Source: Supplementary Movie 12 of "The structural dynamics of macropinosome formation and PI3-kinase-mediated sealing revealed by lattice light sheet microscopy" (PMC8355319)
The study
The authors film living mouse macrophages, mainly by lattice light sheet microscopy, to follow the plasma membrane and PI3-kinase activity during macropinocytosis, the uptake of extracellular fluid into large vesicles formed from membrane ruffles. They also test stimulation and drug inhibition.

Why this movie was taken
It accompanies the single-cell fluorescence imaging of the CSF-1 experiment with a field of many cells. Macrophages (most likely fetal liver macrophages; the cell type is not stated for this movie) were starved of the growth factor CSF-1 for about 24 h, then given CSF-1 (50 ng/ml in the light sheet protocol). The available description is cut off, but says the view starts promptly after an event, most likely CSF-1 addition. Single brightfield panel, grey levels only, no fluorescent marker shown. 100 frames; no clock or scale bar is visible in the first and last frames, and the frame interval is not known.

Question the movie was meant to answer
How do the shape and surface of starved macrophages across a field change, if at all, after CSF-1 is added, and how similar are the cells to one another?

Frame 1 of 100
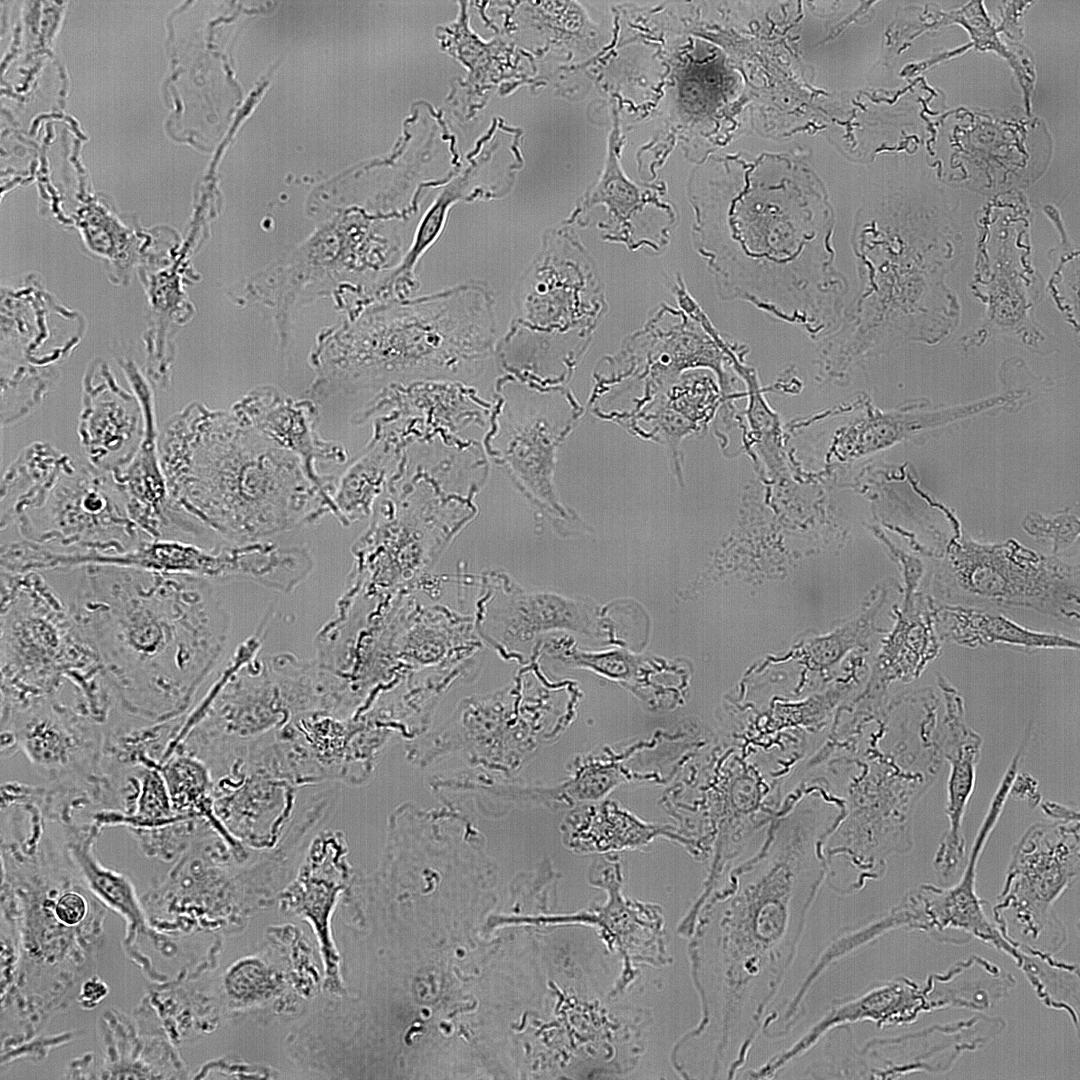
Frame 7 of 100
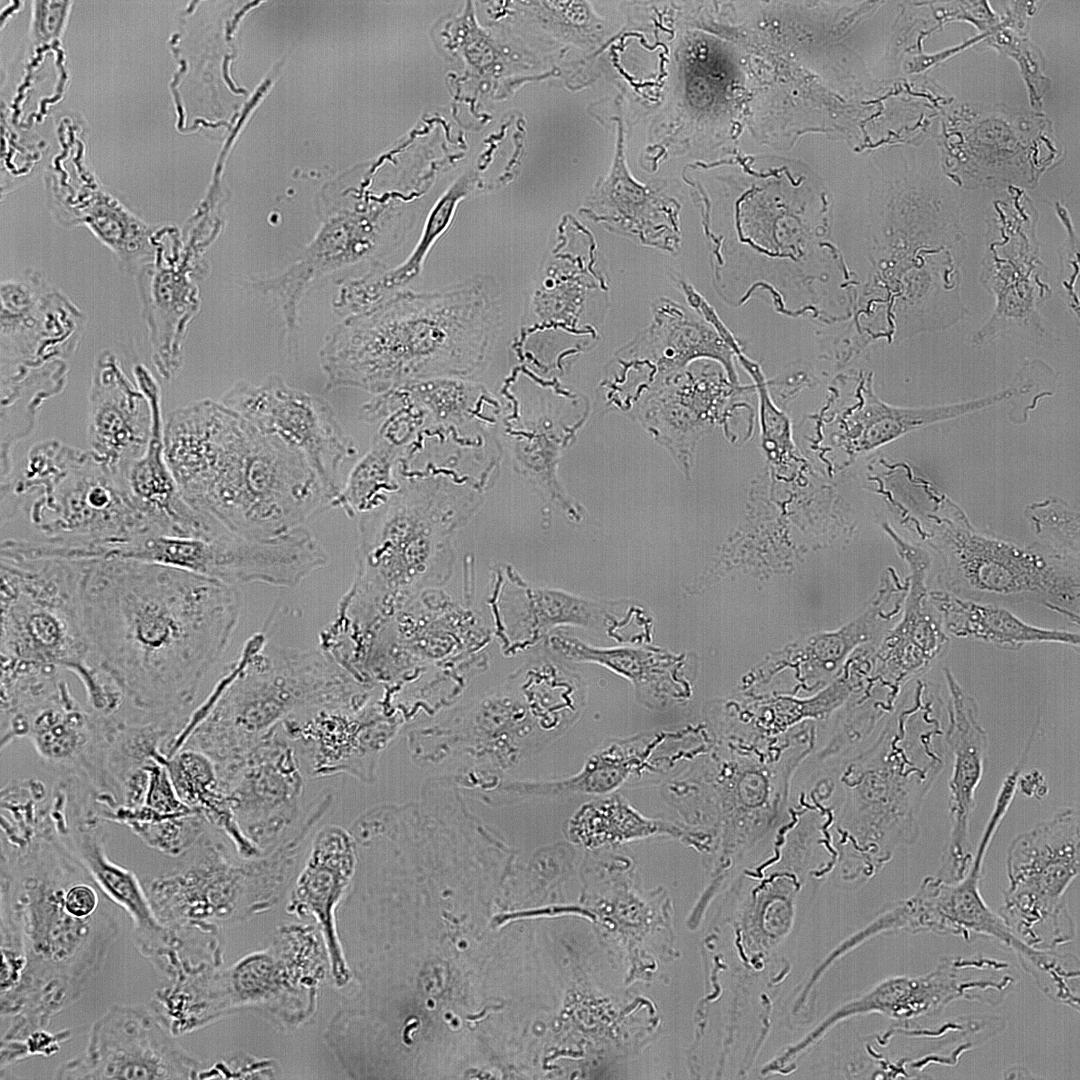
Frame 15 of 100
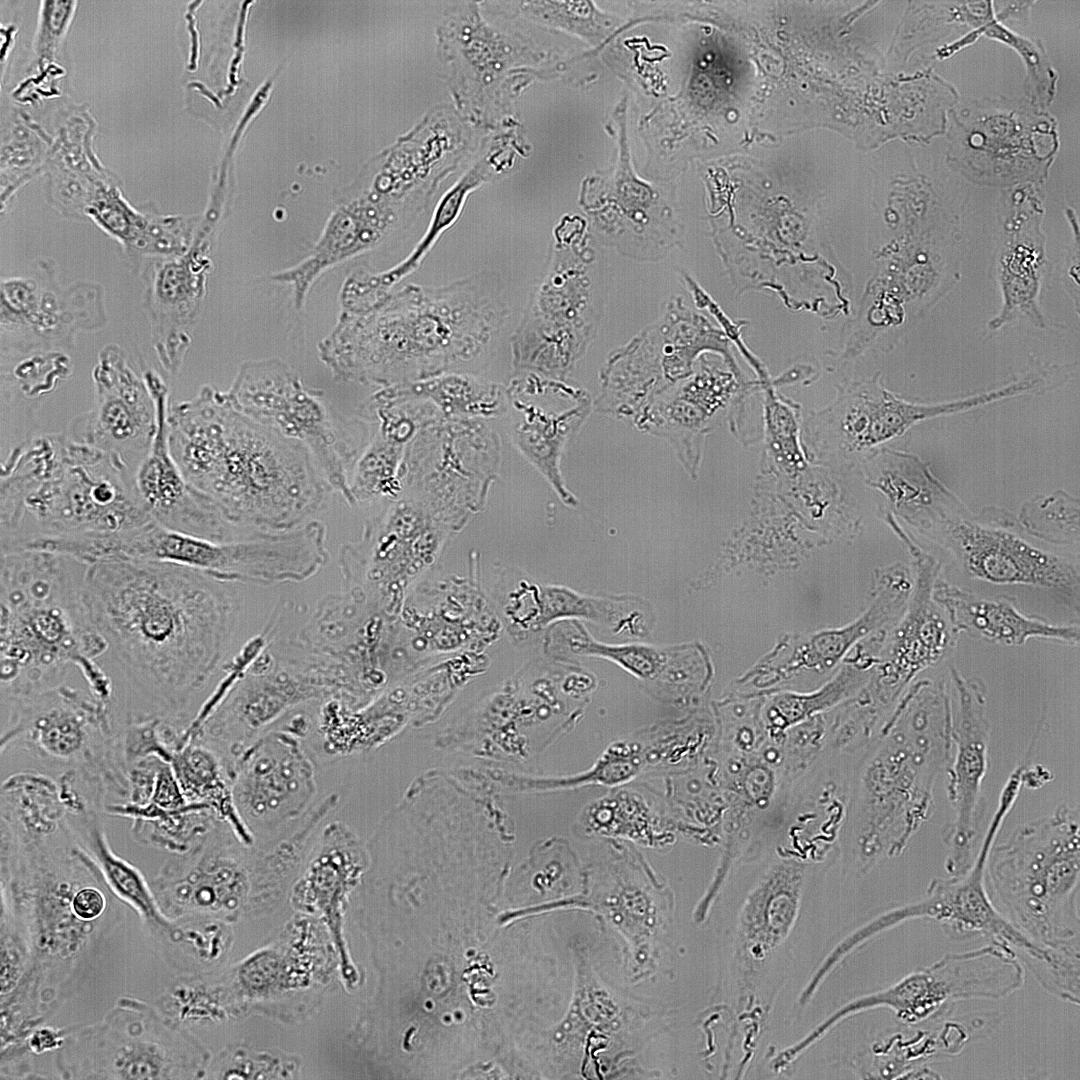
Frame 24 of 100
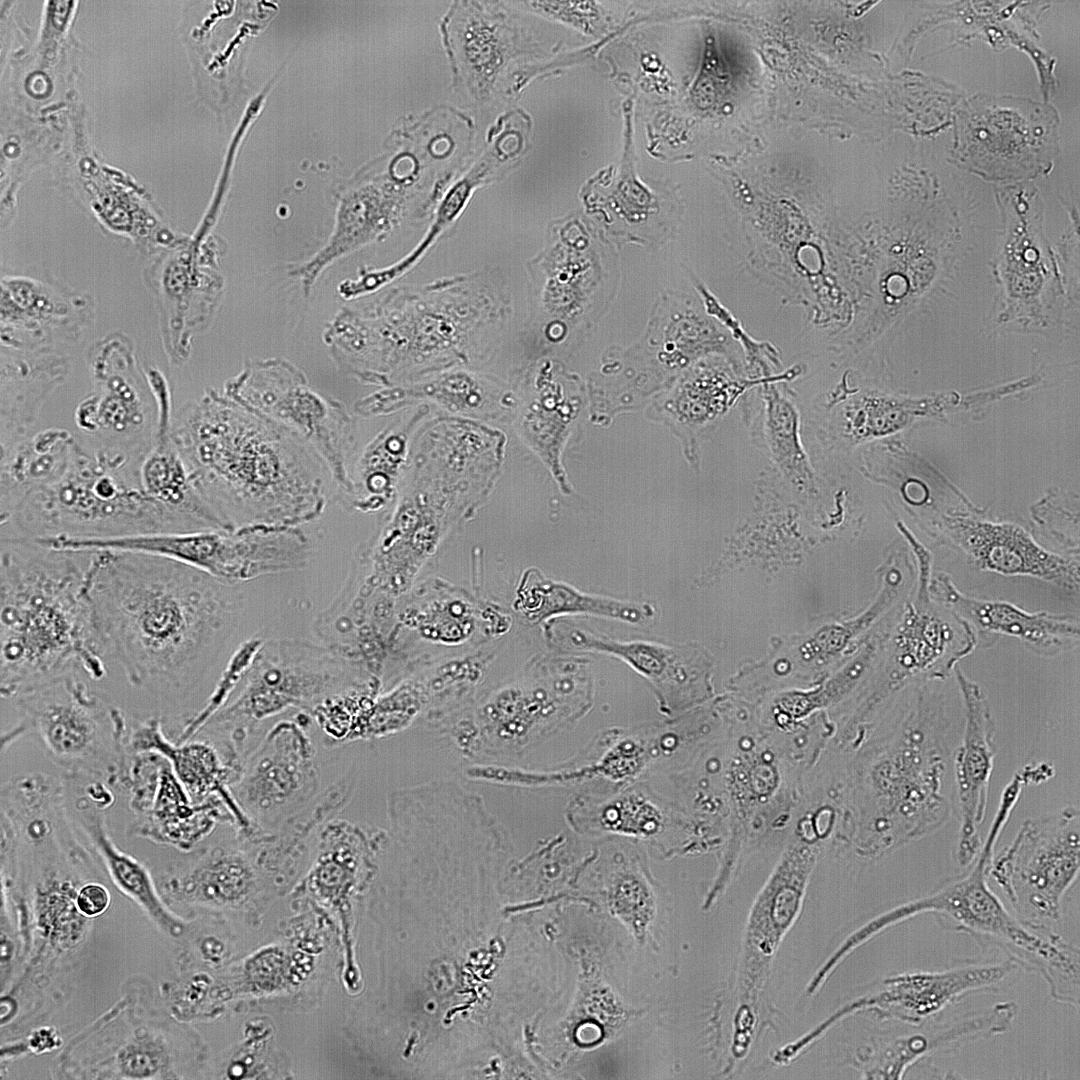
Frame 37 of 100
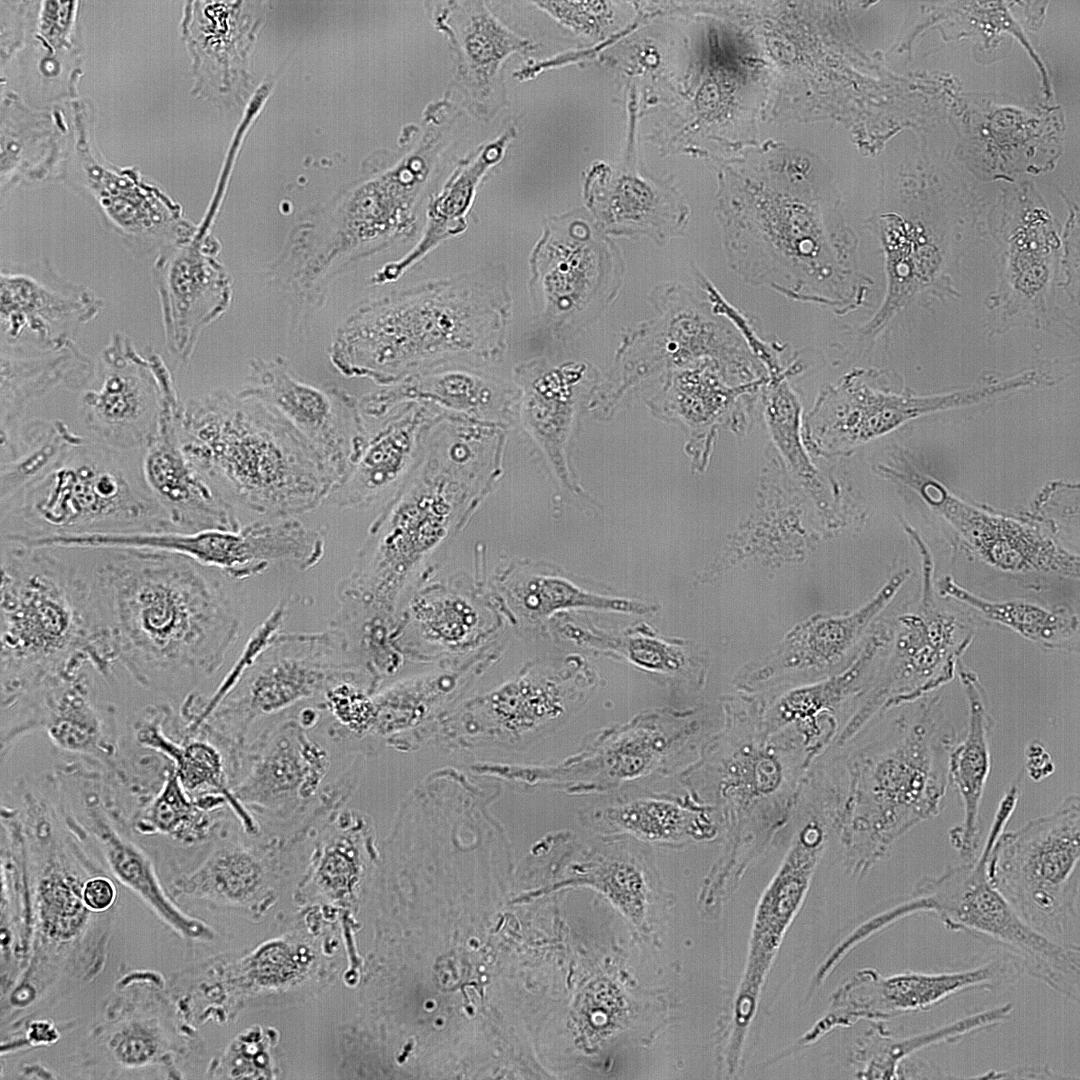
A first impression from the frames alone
One flat macrophage spreads and retracts repeatedly at roughly even intervals without making large vacuoles. The notes describe spreading at 76, retraction at 89 and respreading at 100. The sheets show earlier rounds too: broad at the start, smaller and fringed around 26 to 43, broad again about 46 to 51, ragged near 54 to 66, broad about 71 to 80, withdrawn about 83 to 91, broad at 97 to 100. The later peaks are roughly 25 frames apart. This suggests a slow excitable or mechanical cycle of protrusion and contraction that runs without large cups. Three peaks in one cell could still be chance, and small macropinosomes cannot be excluded.

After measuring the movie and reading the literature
Flat macrophage rim retracts and regrows, without proven rhythm
After growth factor is added, one flat macrophage pulls back parts of its thin rim and pushes them out again without making big vacuoles, but distant parts of the rim act independently and no regular rhythm could be shown.

The even rhythm proposed for this cell did not survive testing. Area over the unobstructed rim has minima near frames 18-23, 41, 66-72 and 96, which looks like roughly 25 frames, but the autocorrelation there is only 0.13-0.23 and no better than a drifting random trace (p = 0.23-0.56). A clean injected cycle was found 39 times in 40 and a loose one 26 in 40, so a sloppy cycle remains possible.

Nor does the cell breathe as a unit. Most neighbouring sectors of the rim move together, distant ones do not; mean correlation over seven sectors is 0.09 (p = 0.068). At frames 97-100, read as broad, the right rim is out while the lower-left is at its smallest.

What is real is retraction and return of the rim itself. After drift correction, kymographs show the edge advance and then slide slowly inward. The paper's own CSF-1 finding is different: a dorsal ruffle sweeping inward over a sheet that stays put. A motionless sheet might mimic empty glass, so I compared them. Quiet, cell-covered sheet in two other cells has texture 3.4 and 6.2, glass 1.4. In this cell seven retractions fall below 2.0, in six of seven sectors, though only one sector does so twice; at a looser cut of 2.6 there are 14, with five of seven sectors repeating. The weaker episodes could still be ruffling over a thin sheet.

No large vacuole was seen in this cell in the frames viewed, while neighbours have them at frames 20-24. Small macropinosomes cannot be excluded.

The behaviour is not unique to this cell, but neither is it shown to be general. Of seven other positions examined, three show repeated edge events clearly, one weakly and three not clearly. The most regular-looking one was noticed after the fact and failed my test.

The likeliest account is local lamellipodial protrusion and retraction with inward ruffling. Lamellipodia that form, collapse and reform are established (PMC3914813), and large protrusions with slow retractions are reported in macrophages (PMC12132572). The source paper mentions spreading and ruffling after CSF-1, and no passage found measures later edge cycles; its Fig. 6d stops at 5.5 min. Excitability, contractility and PI3-kinase dependence are untested: the film has no reporter, inhibitor, unstimulated control or stated frame interval.

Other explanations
(1) Whole-cell excitable or contractile cycle of about 25 frames: for, minima spacing and weak lag-25 peak; against, p = 0.23-0.56, mean sector correlation 0.09 (p = 0.068), 0 of 6 angles significant. About 8%. 
(2) Retraction zone turning round the rim: for, it drifts from about 0 deg at frame 60 to about 100 deg at 80; against, the earlier pair (about 115 deg at frames 12-20, then 25 deg at 18-28) runs the other way: 1 event each way, by eye. About 5%. 
(3) Dorsal ruffle sliding over a fixed sheet, as in Fig. 6a: against, 7 episodes reach glass level, lower than about 95% of quiet covered sheet; not excluded for the weaker episodes, for the far-right sector, or for frames 1-10. As sole cause about 3%. 
(4) Drift, focus or display artefact: against, drift is smooth and corrected, sharpness stable after about frame 30, empty bands sd 0.7-0.8 against 4.7-7.5 at this rim. About 1%.

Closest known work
PMC3914813 (Formation of Transient Lamellipodia, 2014; passages opened) is nearest: repeated formation and collapse of whole lamellipodia, about 10-12 min per cycle in epithelial PtK1 cells, irregular when excitation is rare, with lateral waves reviewed. Same: a flat rim extends, collapses and reforms. Differs: cell type, actin imaging, measured period. 
PMC12132572 (Phactr4 in macrophages, preprint 2025; passages opened): control macrophages show 'large protrusions followed by slow retractions' in kymographs. Differs: 5-min films, no acute CSF-1 after starvation, no whole-rim map. 
PMC7380942 and PMC8942371 (Rho/Rac edge cycles; abstracts only, not opened) are leads for mechanism. 
Left as new: only the setting, a CSF-1-restimulated flat macrophage, in one cell.

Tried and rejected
Whole-cell 25-frame period: autocorrelation and spectrum at three thresholds, not significant; the right sector's p = 0.03-0.05 at 43-45 frames at one threshold did not hold at the others. Local band autocorrelation: no target angle significant; a comparison cell at one angle gave p = 0.024 at lag 35, one of 15 tests. Roughly 6-frame spacing at x245 y505: chosen after looking, p = 0.12-0.26 at its best angles, CV 0.30-0.33 at 70-75 deg but up to 0.49 elsewhere. Low CVs in the target at 5 and 215 deg rest on two intervals each. Claim in my first draft that 4 of 4 other cells cycle: wrong, 7 positions had been looked at, corrected here. Threshold outlines for comparison cells were unreliable because of neighbours, and the target's outlines sit several px outside the visible edge when the cell is small. First texture run failed on memory.

